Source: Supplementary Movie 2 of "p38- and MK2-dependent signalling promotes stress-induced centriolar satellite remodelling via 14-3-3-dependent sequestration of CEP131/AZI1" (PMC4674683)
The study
The authors study centriolar satellites, granules of about 70–100 nm that cluster near the centrosome, in cultured human cells, and ask how cell stress such as ultraviolet light affects them and the satellite protein CEP131.

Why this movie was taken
It checks a mutant CEP131 in live cells without ultraviolet treatment. U2OS (human osteosarcoma) Flp-In T-Rex cells express, from an inducible transgene, GFP-CEP131 with serines 47 and 78 both changed to alanine (S47A/S78A). A companion movie shows the normal (wild-type) version. Single panel, greyscale: white is GFP-CEP131, which can mark both satellites and the centrosome. No other structure is labelled. 200 frames; the printed clock runs from 0 to 796 s, so about 4 s per frame (the caption says 10 min, played 60x faster than real time). No scale bar is seen in the first and last frames, and no pixel size is given.

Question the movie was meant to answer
How are the GFP-CEP131 spots arranged in a cell carrying the mutant protein, and what, if anything, do they do over time?

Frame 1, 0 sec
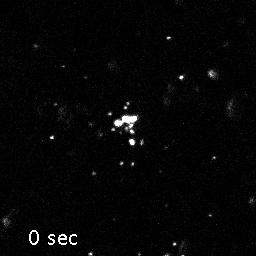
Centriolar satellites are protein granules, built on the scaffold PCM1, that carry CEP131 and other centrosome and cilium proteins. In other work, motors carry them along microtubules toward or away from the centrosome, and they concentrate near it while continually forming and dissolving [PMC6070812]. Ultraviolet stress removes them: MK2, activated by p38, phosphorylates CEP131 at serines 47 and 78, and 14-3-3 proteins bind there. That binding sequesters CEP131 and blocks assembly of new satellites while existing ones dissolve [PMC6070812]. Alanine at both sites should block that switch. This unstressed cell therefore tests whether the mutant still forms satellites that gather and move.

At the start, mutant CEP131 is assembled into granules and strongly concentrated in one place. A saturated, lobed mass, probably the centrosome with satellites packed against it, is ringed by small separate granules, and others lie scattered far out in the cytoplasm. The two unphosphorylatable serines thus do not prevent granule assembly or clustering. The mass is too bright to separate centrioles from satellites, and overexpression may enlarge it. The fainter, diffuse spots are probably granules out of focus. One frame cannot show whether the outlying granules are travelling, diffusing or anchored; the next frames must show that.

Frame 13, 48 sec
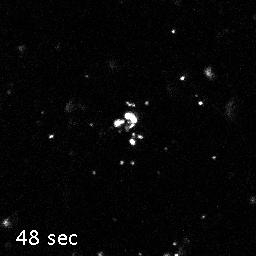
The mutant satellites behave as a mixed population: most are held nearly in place while a few move in short steps, so blocking both phosphosites does not freeze them. One granule to the side of the cluster sharpens into focus by 16 s, jumps inward by 20 s, then almost stops, as expected for a brief dynein-driven run along a microtubule followed by a pause. In the same 4 s a granule farther out, newly in focus, steps outward and then stays put, so the two movements are not whole-cell drift. The pair below the cluster barely moves, which argues against free diffusion.

Satellites also join and leave a neighbour. A granule beside the large one below the mass closes in and is no longer separate by 12 s; between 44 and 48 s a granule splits off from the same group and stands clear to the side. Whether it is the same one cannot be told.

The central mass remodels as well. Its elongated upper part bends into a hook between 16 and 24 s, and by 48 s a gap separates it from the neighbouring lobe. It is therefore probably several packed, rearranging satellite aggregates rather than one rigid body.

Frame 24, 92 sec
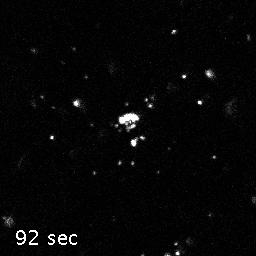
The mutant satellites keep feeding into the pericentrosomal cluster and coalescing there, which strengthens the case that alanines at both sites leave basal transport and packing intact. The two lobes separated at 48 s touch again by 56 to 60 s, loosen by 68 s, and then, between 88 and 92 s, the smaller lobe shifts in and they form one bar. Their contact is thus made and broken repeatedly; whether they finally fused or are packed too tightly to resolve is unclear. From the short chain beside the mass, one granule works its way along the mass by 72 s and is no longer separate at 76 s, so it probably docked.

On the outer side, faint granules lie strung along a line toward the cluster by 64 s. By 72 s one sits beside the granule already there, then backs off slightly and stalls. This fits dynein runs on a shared microtubule, with pauses or brief reversals, though microtubules are unlabelled. A hazy aggregate on the opposite side hops obliquely inward between 68 and 72 s and sharpens as it does so; movement and focus change together, so its brightening need not mean new assembly. The lower pair stays almost fixed, as before.

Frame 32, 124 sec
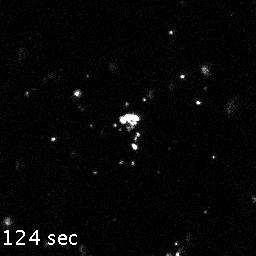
A mutant satellite now makes the clearest inward delivery so far, so S47A/S78A CEP131 still supports directed transport to the pericentrosomal cluster. The brighter granule of the outer pair leaves its neighbour, advances by 96 s, touches the mass by 104 s and is no longer separate at 108 s. That steady approach suggests a dynein run followed by docking, while the neighbour left behind barely moves. The strand under the mass also closes onto the bar by 108 s, forming a hook, so the cluster is still packing.

Traffic is not only inward. The large granule below steps away from the cluster between 96 and 104 s, then holds, leaving a smaller granule behind. Its side companion swings toward the mass between 120 and 124 s. The aggregate that had sharpened on the opposite side shifts mostly sideways, with its largest jump in those same last 4 s. Kinesin pulling, dynein on curved microtubules or microtubule movement could explain these shifts; the movie cannot separate them.

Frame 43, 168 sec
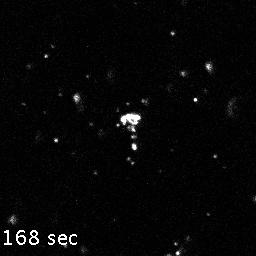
The mutant satellites switch between holding and running, so the still ones are probably restrained for a time rather than permanently anchored. In the lower pair, which had been nearly fixed, one granule stays put through about 152 s, then shifts quickly toward its stationary partner and slightly inward by 160 s. Release from a tether or renewed motor engagement could explain this. The large granule nearer the mass barely moves.

Transport also continues near and far. The side companion that swung inward by 124 s reaches the fringe of the mass by 140 s, while the small granule it left lags behind. Far out, a bright granule covers similar distances in the same general direction from 152 to 160 and from 160 to 168 s. That steadiness favours motor transport over diffusion. Its path closes on the cluster obliquely, as dynein on a curved microtubule might produce. The central mass changes outline but stays packed, so delivery and clustering persist without the two phosphosites.

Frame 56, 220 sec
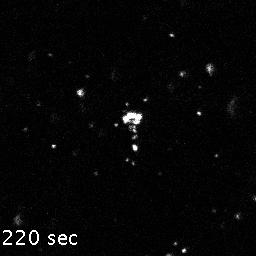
Mutant satellites are trafficking in both directions, so the cluster looks like a dynamic balance between delivery and departure rather than a one-way sink. The hazy group above the mass resolves into two granules by 204 s: one holds its place while the other nears the mass by 212 s and is no longer separate at 220 s. Dynein-driven docking is the likely explanation, though focus could contribute. The side companion that reached the fringe by 140 s stays in the short strand under the mass. By contrast, another small granule at the opposite edge never joins: it hovers just clear of the mass, backing off briefly around 208 s, so proximity does not guarantee capture.

Far out, a bright granule steps away from the cluster through 184 s, as kinesin or a curved microtubule track might produce. On the opposite side, another stays still, jumps between 184 and 188 s, then stops again. That hop is sideways to the cluster, more like a brief motor run or microtubule shift than steady diffusion. The hazy aggregate blurs and resharpens, probably through focus. The mass reshapes into an arch but stays packed.

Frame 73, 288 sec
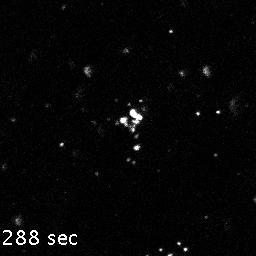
The pericentrosomal cluster comes apart locally, showing that the packed mutant satellites stay separable. The arch first flattens into a tilted bar. Between 284 and 288 s one lobe parts from the rest, which swings into a steeper, still tilted pair. Motor forces pulling in different directions could do this. So could the centrosome turning, and loss of focus at the bridge may exaggerate the gap.

The small granule hovering at this lobe edges closer until about 264 s, backs away by 272 s, and a second granule is distinct at the lobe's margin by 276 s. Contact here is therefore still loose, and docking is unproven.

Farther out, a long-still granule hops inward between 264 and 268 s and stops again, another pause-and-run consistent with dynein. The hazy aggregate runs mostly sideways and slightly away after 280 s; it is caught midway at 284 s and leaves fainter signal behind, so it may have split. A second hazy aggregate nearby shifts the same way in the same seconds, just before the cluster splits, so a moving microtubule array may carry them together. Granules on the opposite side, and the large granule and pair below the cluster, hardly move, which argues against drift of the whole cell.

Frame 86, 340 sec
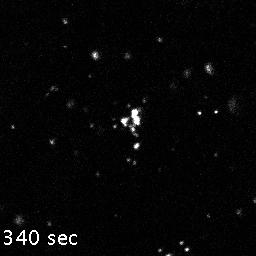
The mutant satellites can reverse direction, the clearest sign yet that their traffic is bidirectional. One outlying granule beside the cluster hops inward between 296 and 304 s, holds until about 324 s, then backs out past its starting point by 340 s. Dynein and kinesin alternating on one granule would explain this, though a shifting microtubule could too. Meanwhile a long-still granule above the cluster runs obliquely inward, in steps after 316 s with the largest between 328 and 332 s, then stops. The hazy aggregate goes the other way, hopping sideways and outward between 312 and 324 s.

The split in the pericentrosomal cluster persists, so it was not just a momentary loss of focus. The larger part becomes a compact upright pair between 332 and 336 s. The lower strand is no longer separate, probably packed against it. A small granule beside the other lobe drifts slightly clear, while the lower pair stays restrained.

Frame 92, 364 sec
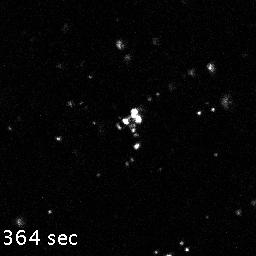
The mutant satellites still alternate between holding and hopping, and each hop comes at its own moment, which suggests motors engaging granule by granule rather than the whole cell shifting. A bright granule above the cluster holds until 352 s, then jumps mostly sideways and slightly outward by 356 s. Its neighbour barely moves, so a motor run or local microtubule shift is more likely than drift. One of an outlying pair hops inward between 356 and 360 s, and another on the opposite side does so by 364 s.

Beside the separated lobe, two small granules are distinct at 348 s, then pack into a curved unit that sits closer to the lobe by 364 s. On the other side, a second granule appears outward of a small one, from a split, transport or focus. The compact pair bends, leaving three lobes in a triangle.

The lower pair, long restrained, now stirs one member at a time. The inner granule steps in line with its fixed partner by 344 s; then, between 360 and 364 s, the partner moves off to the side while the inner one hardly shifts. The two thus probably move independently, though a swivel of the whole pair would look similar.

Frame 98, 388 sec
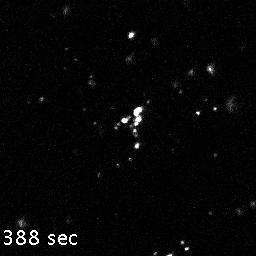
A mutant satellite now makes the longest continuous inward run so far, so CEP131 lacking both phosphosites still supports sustained transport as well as short hops. The bright granule far out to the side leaves its site after 364 s, advances toward the cluster in every frame along a nearly straight path, and lies between the upper and separated lobes by 380 s. It is no longer distinct at 384 s, while the upper lobe lengthens. Dynein-driven delivery and docking would explain this, though the unresolved mass hides its exact partner.

Other granules choose different moments and directions. The bright one above the cluster continues sideways and slightly outward until about 376 s, then holds. Another, almost still through 376 s, has probably turned and run obliquely past the cluster after 380 s, unless focus exchanged two granules.

The lower pair parts by 368 s as one member hops outward, which weakens the idea of a shared tether. The central lobes also loosen again, with the lengthened upper lobe almost separated from the one below by 388 s.

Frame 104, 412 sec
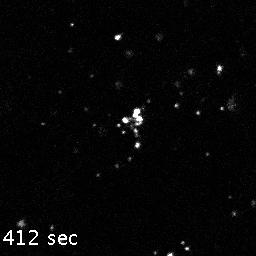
Mutant satellites now run mainly outward, while the pericentrosomal cluster that was loosening repacks, so departure and compaction can coincide. Between 396 and 400 s, the lengthened upper lobe turns upright, shortens and settles against the lobe below. At 400 s a granule appears beside it, well clear of the mass; it steps outward by 404 s, then slows. It may have left the cluster on kinesin, but the exit is not seen and it could have come into focus.

Farther out on that side, one of a pair eases inward until 396 s, then jumps outward by 400 s and stops while its partner stays fixed. A brighter granule moves outward from about 404 s. Such separate timing argues against whole-cell drift.

The two small granules beside the separated lobe draw into a line, then part by 408 s. The outer one seems to swing back toward the cluster by 412 s, unless two granules were exchanged. The bright granule above runs sideways after 404 s, so its hold was another pause.

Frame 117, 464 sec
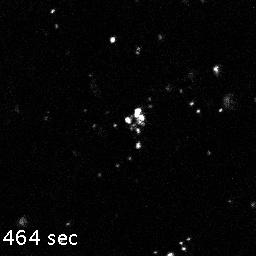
One mutant satellite reverses repeatedly, the strongest support so far for opposing motors acting on the same granule. The granule that appeared beside the upper lobe at 400 s continues outward until 428 s, closing on a neighbour that barely moves, then backs inward by 440 s. It holds until about 460 s and steps outward again by 464 s. Dynein and kinesin taking turns would explain this, and the still neighbour rules out cell drift, though a sliding microtubule remains possible.

The pair near the separated lobe parts in opposite directions. By 420 s the lower granule is no longer distinct at its old place, while small spots lie against the strand below the mass, so it probably docked there. The other hops outward between 420 and 428 s, then mostly holds.

The separated lobe edges toward the main mass without joining it. A second small granule becomes distinct beside the upper lobe by 440 s, through either departure or focus. The bright granule above has largely paused after its run. Exchange thus continues around a persistent cluster without the two phosphosites.

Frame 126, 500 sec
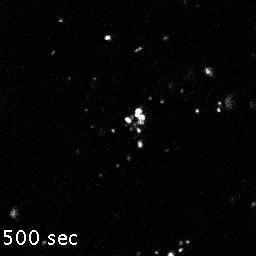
One mutant satellite approaches the pericentrosomal cluster and leaves again, so capture can fail or be brief. The lower of the two small granules beside the upper lobe moves in by 472 s and stays at the lobe's fringe through 480 s. It then runs outward by 488 s and slows, while its companion scarcely moves. Dynein giving way to kinesin would explain this local reversal.

Farther out, the granule that kept reversing now runs fully outward, its fastest move yet. It has passed its still neighbour by 468 s and lies beside the outermost granule on that side by 472 s, its steps lengthening as it goes, then parks without merging. Sustained kinesin pulling would fit. At the edge of the field, a hazy aggregate that had hardly moved slides sideways after 484 s and is no longer visible by 504 s, through transport or focus. The bright granule beyond the upper lobe instead edges toward the cluster after 488 s.

Above the cluster, a two-part granule swivels from upright to oblique, as if its parts were linked. The central lobes stay packed, and the separated lobe has not rejoined, so traffic continues around a stable core.

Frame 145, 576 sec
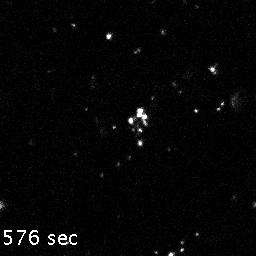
Mutant satellites are mostly holding, but they pivot in place and sometimes hop, so pauses look like flexible attachment rather than rigid anchoring. The two-part granule above the cluster swings toward upright by 536 s, then back to a flat tilt by 552 s, yet its parts stay together, strengthening the case that they are linked. The parked outermost pair also jostles and re-tilts without merging; whether its members share a tether is unclear.

Transport continues in brief steps. Far below the cluster, a granule hops obliquely by 512 s, holds for about 40 s, and hops again the same way by 564 s, favouring intermittent motor engagement over free diffusion. The granule that had left the upper lobe's fringe reverses: it goes outward until about 536 s, then comes back inward through 544 and 548 s, growing fainter as it nears its former companion by 560 s. It is lost by 564 s, and redocking is not seen. Kinesin yielding again to dynein would fit.

At the cluster, the lower strand shows as a distinct arm by 576 s and the separated lobe edges closer without joining. The core is loosening locally without dispersing.

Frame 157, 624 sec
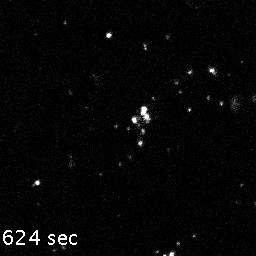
A mutant satellite aggregate makes a long inward journey from the edge of the field, so S47A/S78A CEP131 can still be carried toward the centrosome over distance. It enters at 576 s, moves fully into view by 584 s and heads almost straight for the cluster until 608 s, slowing around 600 s, then nearly stops. A dynein run with a pause fits; diffusion would not keep that heading. It may be the hazy aggregate that left the same edge around 500 s, which would make this a reversal, but it was out of view in between.

The parked outermost pair separates by 584 s: one member jumps inward, reaching a granule nearer the cluster, then eases back and steps sideways and outward by 624 s, while its partner stays. The pair therefore had no firm shared tether. By contrast, the two-part granule above shifts sideways and outward after 600 s and turns upright intact, supporting linkage.

The distinct lower arm draws back against the core by 592 s, so that loosening was temporary. Both core and separated lobe then shift slightly together, while the large granule below stays put, perhaps because the centrosome moved. Satellites sharpening together beyond the upper lobe at 624 s probably reflect focus.

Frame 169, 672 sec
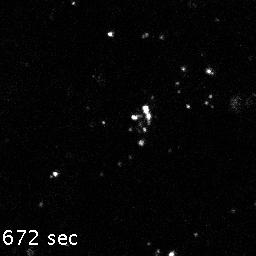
Mutant satellites make inward hops from opposite sides of the cell in the same 8 s, which rules out whole-cell drift and fits dynein converging on the pericentrosomal cluster. The large outer aggregate takes a short inward step by 632 s, slips back slightly, holds until 664 s, then jumps inward by 672 s. Its faint attached companion keeps pace, suggesting shared cargo. A separate granule draws up beside the aggregate by 656 s but does not go along; a spot farther out at 672 s may be that granule reversing. On the opposite side, one of a pair apparently leaps inward past its nearly still partner after 664 s.

Outward traffic persists. A granule beside the separated lobe moves inward by 632 s, then reverses and withdraws in steps, probably as kinesin takes over. The two-part granule above flattens, then hops outward intact by 664 s.

The core stretches into a bar, and the separated lobe extends a faint arm toward it by 672 s, perhaps beginning to repack.

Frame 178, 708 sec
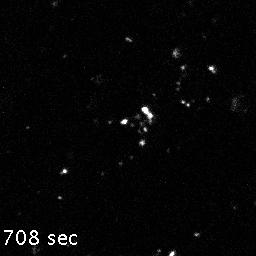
A packed piece of the pericentrosomal cluster now leaves, so clustering of the mutant satellites stays reversible even for a large aggregate. The separated lobe holds beside the core until 700 s, parts from its faint arm by 704 s, then jumps outward by 708 s, leaving weak granules behind. That arm was therefore not the start of repacking, as I suggested. Kinesin could drive so sudden an exit, or release of a tether or a sliding microtubule. A small granule beyond the lobe meanwhile edges inward, so the whole region is not drifting. The core stays compact.

The fastest run so far happens above the cluster. The brightest granule there leaves its long-held site after 688 s, is caught far along its path at 692 and 696 s, and slows by 700 s, blurring as it arrives. It crosses past the cluster more than toward it, so a motor run need not follow a track aimed at the centrosome.

Inward traffic continues too. The large outer aggregate hops toward the core by 680 s, slips back slightly and parks; a smaller granule near it jumps inward after 704 s. On the opposite side, one of a pair runs inward through 676 s and parks by 684 s beside a nearly still granule.

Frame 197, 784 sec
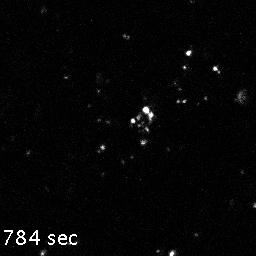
The mutant satellites bring back the packed piece that had just left, so even a large aggregate can go out and return. The separated lobe moves farther outward by 720 s, draws out into a two-part body and holds until 732 s. It then steps back in every frame to lie beside the core by 744 s and stays there, compact again but unjoined. Its departure was thus an excursion, not a lasting loss. Kinesin yielding to dynein would explain this, though an elastic tether or sliding microtubule could too.

The large outer aggregate resumes its journey with a clear inward run to 732 s, parks until 772 s, then hops inward again by 784 s, as intermittent dynein engagement predicts.

Above the cluster, the granule that made the fast run goes out and back in turn. It sharpens and steps outward by 764 s, is far out by 768 s, and returns along nearly the same line to stop beside its old site by 780 s. Following it frame by frame at similar brightness makes one reversing granule far more likely than a newcomer. A pair on that side of the core parts, closes and parts again, suggesting flexible attachment. The core itself persists.

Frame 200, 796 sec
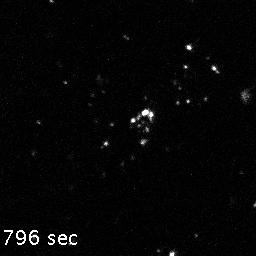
Mutant satellites are still exchanging around an intact pericentrosomal cluster as the movie ends. The large outer aggregate continues inward in every frame, its faint companion keeping pace, which strengthens the case for shared, dynein-carried cargo. The bright granule above the cluster, which had run inward by 784 s, steps outward by 788 s and nearly stops, fitting kinesin taking over. The outer member of the pair beside the core also moves away while its partner barely shifts, so any attachment is loose.

The upper lobe settles toward its neighbour and broadens by 796 s. Small granules lie between the core and the separated lobe, but a lasting join is not shown.

Across about 13 min, CEP131 lacking both phosphosites keeps satellites clustered and moving in both directions, so phosphorylation of these serines appears dispensable for basal clustering and motility. Whether speeds match wild type requires the companion movie, and resistance to ultraviolet dispersal is untested here; endogenous CEP131 may also contribute.

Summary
Centriolar satellites gather around the centrosome through a balance of delivery, retention and departure; in other work, wild-type GFP-CEP131 satellites explore locally and make rapid stepwise moves, probably along microtubules, toward or away from the centrosome [PMC6070812]. Here, S47A/S78A CEP131 forms granules packed into one probable pericentrosomal cluster, with others scattered through the cytoplasm (0 s). Most granules hold for tens of seconds, then hop, each at its own moment, which argues against whole-cell drift. Some run inward and become indistinguishable from the mass (96–108 s, 364–384 s), and a large aggregate approaches in steps from the edge of the field (576–796 s). Others move outward or reverse (296–340 s, 412–472 s, 464–560 s, 760–780 s), probably as opposing motors alternate, although neither motors nor microtubules are labelled. The cluster itself remodels: its lobes join (88–92 s), form an arch (220 s) and split (284–288 s). The separated lobe later jumps away and returns (704–744 s). The mutant satellites thus exchange and rearrange continually around a cluster that persists to 796 s.

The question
The movie answers its descriptive question clearly for this one cell. Mutant CEP131 spots form a central cluster ringed by smaller granules, with others scattered farther out, at 0, 220, 388, 624 and 796 s. Over time they pause, hop in both directions, appear to dock or leave, and the cluster changes shape without dispersing. The 364–384 s run, the 464–488 s reversal and the 576–796 s journey show the motility best. The companion wild-type movie looks alike: a lobed cluster, small granules that mostly hold and occasionally hop, and a cluster that reshapes but persists for 800 s. With one cell each and no scale bar, true speeds cannot be compared. Resistance to ultraviolet is untested, and since that stress blocks satellite assembly while existing ones dissolve [PMC6070812], normal movement here does not predict it. Endogenous CEP131 may also contribute.

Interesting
First, the separated lobe departs and returns (704–744 s). It may be a satellite aggregate, or satellites around a mobile centriole. I am confident of the excursion but not of its identity. Imaging centrin with PCM1 would distinguish these, and nocodazole would test microtubule dependence.

Second, some paired granules travel or pivot together: the two-part granule above the cluster (about 456–796 s) and the large aggregate with its faint companion (624–796 s). Physical linkage, perhaps through PCM1, is likely but unproven; a shared microtubule could also explain it. Faster super-resolution imaging and cutting one pair member free with a laser would test it.

Third, some traffic may pass the centrosome rather than end there. The fastest run (688–700 s) crosses past the cluster. A granule that enters the cluster by 384 s is followed, at 400 s, by one of similar brightness on the far side as the lobe that had lengthened shortens again. I am confident of the first, but the second is only a guess, because the passage is hidden in the mass. Photoactivating single granules alongside labelled microtubules would test it.

The cluster dims by about half, but long-held granules lose a similar or larger fraction and the wild-type cluster also halves, so bleaching, perhaps with defocus, is a better explanation than net loss of CEP131.

